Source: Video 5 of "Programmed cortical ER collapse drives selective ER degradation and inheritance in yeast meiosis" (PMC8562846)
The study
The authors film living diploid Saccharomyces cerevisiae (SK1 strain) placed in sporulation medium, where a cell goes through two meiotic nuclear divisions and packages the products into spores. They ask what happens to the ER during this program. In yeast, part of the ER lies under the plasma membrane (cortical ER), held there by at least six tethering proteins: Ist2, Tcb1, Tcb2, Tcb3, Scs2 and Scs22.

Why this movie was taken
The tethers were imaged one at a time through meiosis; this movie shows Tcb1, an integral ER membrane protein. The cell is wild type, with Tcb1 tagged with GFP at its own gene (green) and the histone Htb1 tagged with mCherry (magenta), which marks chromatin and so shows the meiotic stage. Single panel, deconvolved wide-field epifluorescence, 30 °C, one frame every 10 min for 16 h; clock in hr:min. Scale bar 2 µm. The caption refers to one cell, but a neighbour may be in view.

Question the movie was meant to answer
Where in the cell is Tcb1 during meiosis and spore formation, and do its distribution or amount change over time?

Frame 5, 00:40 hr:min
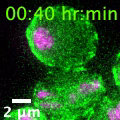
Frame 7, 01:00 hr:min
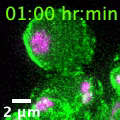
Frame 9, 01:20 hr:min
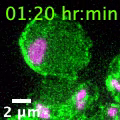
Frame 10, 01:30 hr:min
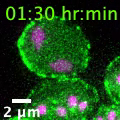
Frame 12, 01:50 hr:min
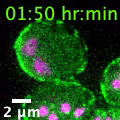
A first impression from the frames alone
Both cells show a transient internal Tcb1 signal, with a blurred cortex, just after anaphase II, then recover. Seen: the lower cell loses its distinct cortical patches and fills with grainy or clumped Tcb1 at 00:40-01:20, right after its chromatin becomes four masses, and has a thin cortical line again at 01:30. The main cell does something similar at 03:10-03:30: coarse Tcb1 on the side facing the neighbour and a lost line on one flank, resolved by 03:50. The notes explained each episode separately by focus or shape, but in both cells it falls at the same meiotic stage although the cells are about two hours apart. The companion movie shows cortical ER collapsing around anaphase II. Inference: a subset of Tcb1 contacts may briefly undock and re-dock, or Tcb1 may ride on the collapsing ER for a while, beneath a stable cortical pool. Shape change or a focus shift in both cells is the main alternative.

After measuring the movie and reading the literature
Faint internal tether signal rearranges during meiosis II
In both cells of this movie the weak green signal inside the cell becomes uneven as the second meiotic division stretches the nuclei, while most of the protein stays at the cell edge; this could be a small share of the protein moving with internal membranes or just cell background pushed aside by the vacuole, and tethers letting go and re-attaching is not supported.

First, what could not be tested: this movie has no ER marker and no untagged control, so whether the internal green is ER-bound Tcb1 or displaced background is open. My texture measure also failed to show a sharp step in the one ER-lumen movie, so its negatives are weak.

Tricalbins such as Tcb1 hold part of the yeast ER against the plasma membrane, and the source paper reports that they stay cortical while most ER collapses at anaphase II. The first reader saw, in two cells, a brief internal signal with a blurred cortex.

The internal change is present in 2 of 2 Tcb1 cells. In the main cell it starts at 02:30, while chromatin is still stretched, as the vacuole side falls from 78 to 50 and the nuclear side rises from 84 to 102-105. The ratio of the two goes from about 1 to 1.6-2.1 and remains 1.3-1.75 later, so recovery is partial. The interior gains nothing clear relative to the cortex: signal is redistributed. In the lower cell texture rises from CV 0.05-0.07 to 0.14-0.27 and then falls, but that cell is cropped, overlapped and moving.

A stage-specific cortex loss was measured in 0 of 2 cells. The main cell's left edge keeps its height and width through frames 20-22, and its right flank, faded to the eye, has contrast no lower than in several earlier frames. The lower cell's arc is unchanged. Sharp edges on other cells exclude a field-wide focus shift. Images suggest an inward-bent flank beside an outward-pushed nucleus, but edge tracing was too unstable to prove it.

Of three other retained-tether movies, one repeats the pattern clearly: the Tcb3 cell shows internal strands and pale rims on chromatin at 01:30-02:00, fading afterwards. Tcb2 is inconclusive and Ist2 shows mostly a lasting dark area.

The best account is that faint internal signal follows the anaphase II reorganisation of ER and vacuole, with shape change adding local blur. A minor Tcb1 pool on collapsing ER is possible (about 0.35); undocking and re-docking of the cortical pool is unlikely (about 0.07).

Figure 2 A of the paper shows what appears to be frame 16, with the uneven interior visible, but the arrows and the text read address the cortex only. Figure S2 G shows no dip in Tcb3 clustering at collapse. Five searches found no report of transient internal tricalbin in meiosis. At most this qualifies 'retained' for three tricalbin cells; interest is low to modest.

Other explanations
1. Cytosolic GFP or autofluorescence displaced by a vacuole, no ER-bound Tcb1: for - smooth texture, dark zone that persists, no untagged control. Against - strands and chromatin-rim signal in the Tcb3 cell, ring-like signal around nuclear pairs in the lower cell, which may be overlap. About 0.45; can coexist with shape change.
2. Undocking and re-docking of cortical contacts: for - flank line looks faded then returns. Against - stage-specific cortex loss measured in 0 of 2 cells; left cortex steady; cortical mean drifts 146->113 with no rebound at frame 24. About 0.07.
3. Whole-field focus shift: against - other cells' edges stay sharp during each episode. About 0.03. Tilt or z-shape change of one cell is not excluded and probably contributes.
4. Overlap with another cell: lower cell only, about 0.3 there.

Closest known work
PMC8562846 (opened, the source) is nearest: same cells and stage, bulk ER collapse, retained tricalbins, Scs2/Scs22 moving with collapsed ER. What is left as new is only the possible minor internal tricalbin fraction, unmentioned in the passages read though visible in its Fig. 2 A. PMC6863393 (opened, passages): Tcb1-GFP overlaps completely with Tcb3-mRuby in cortical ER of yeast cells; no meiotic imaging in the passages found. PMC13720134 (opened, passages): cites the ER remodelling; nothing found on tricalbin localisation. PMC6711709 and PMC10890087 (search results only): background on meiosis II remodelling and prospore membranes. Five searches found no paper on transient internal tricalbin in meiosis.

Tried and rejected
Whole-cell contour bridged the indented flanks, so solidity and area could not test shape change. Threshold segmentation of V4 mixed cortex into the interior; replaced by a fixed inner disc. Flank edge radii were unstable, so indentation rests on images only. Flank contrast was as low at frames 7, 9 and 15-18 as at 20-22, against a stage-specific loss. Re-centring in a check slipped in some frames (16, 17, 20, 30); the trend is read across frames and agrees with checks. Fine-grain texture rises steadily as signal fades and does not mark the episode in the main cell. HDEL positive control gave no sharp step in CV, so the metric is not a validated detector of ER collapse, though it does register the visible Tcb3 case.

